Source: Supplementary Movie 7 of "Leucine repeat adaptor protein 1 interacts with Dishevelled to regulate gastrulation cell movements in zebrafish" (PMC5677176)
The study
The authors examine whether Lurap1, an adaptor protein, has a role in Wnt/planar cell polarity signalling and in the convergence and extension movements of vertebrate gastrulation, using zebrafish mutants, mRNA injection, morpholino knockdown and live imaging.

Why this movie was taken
It is the wild-type reference for a series of movies of cells with altered signalling. Donor embryos were injected at the 1-cell stage with mRNAs for membrane GFP (green, cell membrane) and Histone2B-RFP (red, nucleus). At sphere stage, labelled cells were transplanted to the margin of an unlabelled recipient of the same genotype, so that single cells and their protrusions stand out against dark, unlabelled neighbours. The cell filmed lies in the notochord at about 90% epiboly. Single panel, anterior to the top, so the mediolateral axis runs left to right. 30 frames; embryos in the study were imaged every 15 or 30 s for 15 or 30 min, but the interval for this movie is not stated. No clock or scale bar is visible.

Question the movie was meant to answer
What are the shape, orientation and protrusive activity of a wild-type notochord cell over time?

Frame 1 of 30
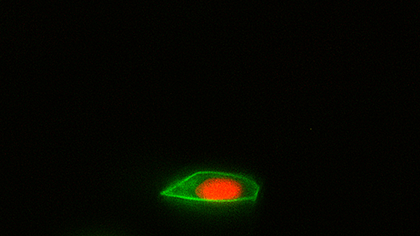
This is a single wild-type axial mesoderm cell working inside the forming notochord, wedged between neighbours that are present on all sides but carry no label. In vertebrate gastrulae, such cells narrow and lengthen the body axis by mediolateral intercalation: they elongate across the axis, extend actin-based protrusions at their medial and lateral ends, grip adjacent cells and pull themselves between them. Wnt/PCP signalling is known to orient this behaviour, through effectors such as Rho-family GTPases and actomyosin. Membrane GFP traces the cortex and any protrusion, and Histone2B-RFP marks the chromatin, so this cell sets the normal standard for shape, alignment and protrusive activity against which altered signalling can be judged.

The cell is already polarised: it is about three times longer mediolaterally than anteroposteriorly, with its long axis nearly perpendicular to the anterior–posterior axis. One end tapers to a sharp tip, while the other is blunt and faceted, probably moulded by contact with a neighbour. The anterior and posterior faces are smooth, and no long protrusion is out at this moment. The nucleus is a smooth oval stretched along the same axis, with chromatin filling it evenly, so the cell is in interphase rather than rounding for division.

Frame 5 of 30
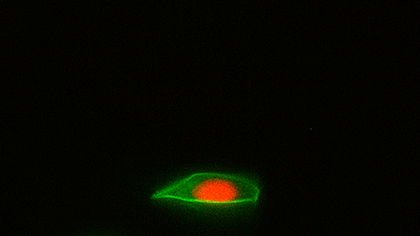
The cell is lengthening along the mediolateral axis by pushing out the narrow end of its taper while the blunt end holds its place. The tip moves out by about 8% of the cell's length, fastest in the first frame or two and then nearly stopping, whereas the wider part of the taper stays where it was. This is therefore local outgrowth at the tip, not an advance of the whole front, and whole-cell drift would have carried both ends along equally. Actin polymerisation probably drives the tip between two unlabelled neighbours, while adhesion holds the opposite end.

The nucleus shifts slightly toward the tip, mostly after the tip has slowed. Actomyosin tension or cytoskeletal coupling could pull it, but neither is labelled here. The posterior membrane now curves inward just behind the tip, which suggests cortical tension or a neighbour pressing in. No protrusion appears on the anterior or posterior face. At the blunt end, a very short, dim wisp of membrane flickers at the anterior corner; it could be a small protrusion or part of that end lying out of focus. The clear outgrowth is mediolateral, as expected of PCP-guided intercalation.

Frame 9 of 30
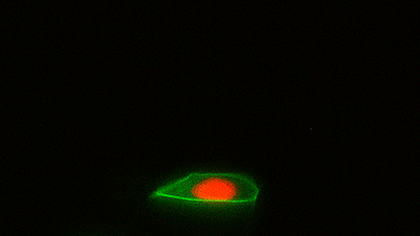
The cell has paused its lengthening and is mostly reshaping its cortex around an advanced tip that stays put. The blunt end and the nucleus also hold their positions, so the earlier gain in length is kept, as expected if adhesion to unlabelled neighbours anchors both ends.

The posterior membrane, which had curved inward behind the tip, flattens gradually and is nearly straight by the last frame. Rising cortical tension between anchored ends could pull it taut, or a neighbour may have stopped pressing in; myosin and the neighbours are unlabelled, so the two cannot be separated. The anterior face sharpens into a corner, probably where two neighbours meet.

At the tip, a short, faint membrane extension now reaches just past the sharply defined cell body, slanting toward the posterior by some 20–30°. This may be a thin protrusion probing between neighbours, though part of the tip lying out of focus would look similar. The dim wisp at the blunt end's anterior corner comes and goes without growing. The anterior and posterior faces still send out no clear protrusions, so the cell keeps its mediolateral polarity through the pause.

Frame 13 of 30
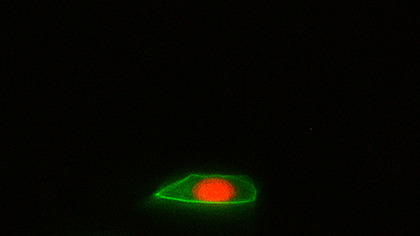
The cell is probably probing ahead from its tapered tip with a thin protrusion, without yet moving its body forward. The faint membrane extension seen earlier about doubles in reach by the middle of the interval, to about a tenth of the cell's length, while the sharply outlined tip stays in place. Such independent growth favours a real protrusion over a merely blurred tip. It points obliquely, about 25–40° toward the posterior from the cell's long axis, so it is not a strictly mediolateral probe. By the end it is only a dim haze, so it may have thinned, partly withdrawn or slipped out of the focal plane. It shows no sign of having pulled the body forward.

At the opposite end, the angular corner softens into a curve and draws in very slightly, and the posterior membrane bows gently outward. The nucleus becomes a little rounder. A small relaxation of stretch or a shift in neighbour contacts could explain these changes. The anterior and posterior faces remain free of protrusions, so outgrowth still comes from an end of the cell even though its direction slants.

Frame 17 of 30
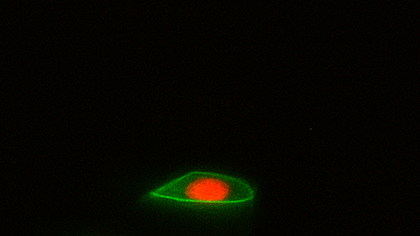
The cell shifts its contents toward the tapered end with no clear gain in length. The tip edges out by about 3–4% of cell length, mostly in the first two or three frames, and the blunt end draws in late by a similar amount. The nucleus moves the same way by about 6%, and it starts with the tip rather than after it. Because the nucleus moves further than either end and the wider taper does not advance, it is changing its place inside the cell. Actomyosin contraction behind it or cytoplasmic flow toward the tip could do this, though neither is labelled. The small matching shifts of the two ends are hard to separate from tissue drift.

The tip does not follow the dim extension. It moves almost straight along the mediolateral axis, while the extension persists ahead of it, still slanting toward the posterior by about 35°. Nothing here shows the probe pulling the body. The blunt end loses its flat facet and narrows, so the cell approaches a spindle shape tapered at both mediolateral ends. The anterior corner rounds, probably as neighbour contacts or cortical tension change. The anterior and posterior faces remain free of protrusions.

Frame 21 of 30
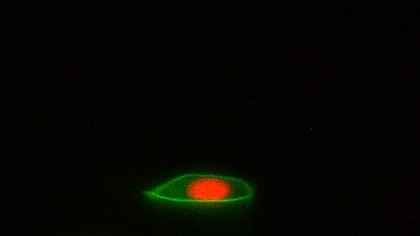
The cell now extends a distinct, thin protrusion from its tapered end. For most of the interval this tip barely moves; a small bright knob of membrane then gathers there, and by the last frame it has become a narrow spike reaching forward by about 5% of cell length. Because the spike is bright and the nucleus behind it hardly moves, this is local membrane outgrowth, probably driven by actin polymerisation. It points straight along the mediolateral axis, whereas the earlier dim extension slanted toward the posterior and was still faintly visible the frame before. It therefore looks like a new protrusion in a new direction, although a change of focus between two parts of the tip remains possible.

Meanwhile, the cell narrows anteroposteriorly by nearly a tenth as its anterior face flattens, and the front behind the spike fills out and rounds. Cortical contraction or squeezing by neighbours could displace cytoplasm toward the tip in this way. The blunt end draws in only slightly and regains a shoulder on its anterior side, so its approach to a spindle shape was temporary, probably as neighbour contacts changed. The distinct protrusion is confined to one end.

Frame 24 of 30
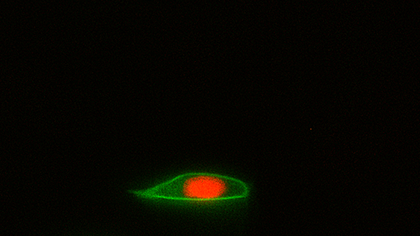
The cell elongates its spike into a longer, tapering process while the main body gains no ground on its nucleus. The visible reach of the tip extends at a fairly steady pace by about 12% of cell length, the largest gain since the early lengthening. The narrow base of the process advances by about 7–8%, but the broad taper behind it moves by only 2–3%, no more than the nucleus. By the last frame, the junction between spike and body has become a hazy cone, which suggests a thin, sheet-like or folded membrane, though out-of-focus membrane could look similar. Actin polymerisation probably drives the process; some cytoplasm may enter its base, but no sizeable new cell body has formed.

The nucleus and blunt end shift the same way by about 4% each. A dim second labelled source at the posterior edge of the field drifts in the same direction during the movie, so tissue drift could account for that shared movement, but not for the tip's extra advance. Pulling by a gripping tip therefore need not be invoked here. The blunt end's anterior shoulder rounds off and its posterior corner sharpens, probably through changing neighbour contacts. Clear outgrowth stays mediolateral and at one end.

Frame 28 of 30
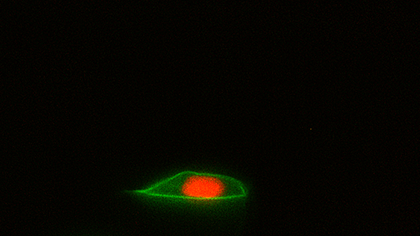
The cell pushes a thin protrusion far ahead of its body, then appears to withdraw most of the gain. The process narrows into a slender filopodium-like stalk and gains about 10% of cell length over two frames, briefly splitting into two closely spaced prongs. Its outer part then fades and at least two-thirds of that gain in visible reach is lost; retraction is likely, though slipping out of focus would look similar. The hazy cone at its base sharpens into the stalk, so any cytoplasm there did not remain as a broad front. By the last frame, the stalk's base is bright while the body behind it has barely moved, so membrane is probably gathering or folding at the root of the process.

The nucleus makes almost no net advance and the blunt end draws in only slightly, so this is mainly a cycle of probing. Dynamic extension and withdrawal of this kind suits a cell testing the space or contacts ahead of it. The anterior membrane peaks ahead of the nucleus and dips over it, while the blunt end becomes oblique, probably through changing neighbour contacts or cortical tension. Clear protrusion remains mediolateral and at one end.

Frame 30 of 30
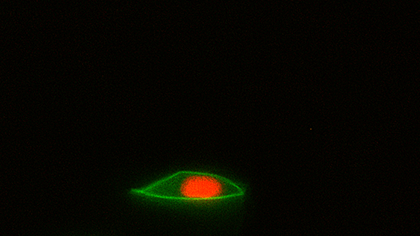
The cell consolidates its protrusion: the fine outer thread disappears while the stalk's base thickens and brightens. Its well-defined bright tip moves out by about 3–5% of cell length even though total visible reach falls slightly. This probably reflects withdrawal of the distal filament with membrane and cytoplasm filling the base, though loss of the thread from focus would look similar. The body's taper follows by about 3–5%, supporting partial refilling of the stalk. The nucleus and blunt end shift the same way by 2–3%, so roughly half of these movements may be drift.

The oblique blunt end narrows toward a point, the anterior dip over the nucleus smooths out and the posterior face bows outward, giving a spindle shape. Redistributed cortical tension or changing neighbour contacts could explain this.

Across the movie, this wild-type cell keeps its mediolateral alignment while repeatedly extending protrusions from one end, first obliquely and later straight along the axis. Only short, dim wisps appear at the other end, and these cannot be told from out-of-focus membrane. Clear protrusive activity in this plane is thus one-sided, and the cell lengthens mainly through its terminal process; insertion between the unlabelled neighbours remains inferred.

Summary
In the forming notochord, cells narrow and lengthen the axis by mediolateral intercalation: known work shows them aligning across the axis under PCP guidance, extending mediolateral protrusions and moving between neighbours [PMC7250581, PMC3793869]. This wild-type cell stayed aligned and extended protrusions in bouts from its tapered end. The narrow tip lengthened by about 8% of cell length in frames 1–5 and paused by frame 9. A faint, posteriorly slanting extension probed ahead in frames 9–13, and by frame 17 the nucleus had shifted toward the tip with no clear gain in length. A thin spike pointing straight along the mediolateral axis formed in frame 21 and lengthened by frame 24. It became a filopodium-like stalk, briefly forked in frame 26, then lost most of that last gain by frame 28; its base thickened by frame 30. Overall, the tip moved about 30% of the initial cell length, the nucleus slightly under 20% and the blunt end about 15%. A dim second labelled source at the field's posterior edge drifts about 10% the same way, so much of the nuclear and rear movement may be tissue drift. The lengthening, about 14%, is secure; translocation is not. At 15 or 30 s per frame the movie would span about 7 or 14 min, but its interval is not stated.

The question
The movie answers this partly. Shape and orientation are clear for this cell: it starts about three times longer mediolaterally than anteroposteriorly and ends near four including its stalk, with its long axis staying almost perpendicular to the anterior–posterior axis (frames 1, 9, 17, 24, 30). Protrusive activity is intermittent, clearest in frames 21–30 and fainter and oblique in frames 9–20; no clear protrusion leaves the anterior or posterior face. Clear protrusions come from one end only. The authors' description of this movie calls the behaviour bipolar; at the other end this plane shows only short, dim wisps (for example frames 2, 4 and 8) that may be small protrusions or out-of-focus membrane. One cell in one focal plane cannot define the wild-type norm, and rates cannot be given. Insertion between neighbours is not seen.

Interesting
First, clear protrusion is one-sided, whereas intercalating cells are usually described as bipolar. Monopolar chordamesoderm cells have been reported in Xenopus [PMC3793869], where microtubules grow mainly toward the notochord–somite boundary in cells near it [PMC2223072]. The active end here might face that boundary, or the quiet end might be held by it, or the bias may be brief. I am fairly sure of the pattern in this plane, unsure of its cause. Labelling boundary laminin and all membranes, with z-stacks of many cells for longer, would test it.

Second, the cell lengthens through its terminal process, not by stretching its body. From first frame to last, the distances from the nucleus to the broad taper and to the blunt end barely change, while the narrow process grows and the cell thins by about a tenth. The protrusion may explore and grip before the body is drawn in, or it may be exploratory only; no clear body advance following a probe is seen. Confidence in the geometry is good. Fast z-stacks with actin and cadherin reporters, plus local Rac or Arp2/3 inhibition, would separate these.

Third, probing changes direction. The dim extension slants 20–40° toward the posterior in frames 9–20, then the bright spike emerges straight along the mediolateral axis within one frame. A new protrusion could have replaced a failed one, perhaps along a different gap between neighbours, or focus could have moved between two parts of the tip. Confidence is moderate. Labelling the neighbours' membranes and imaging in depth would tell.

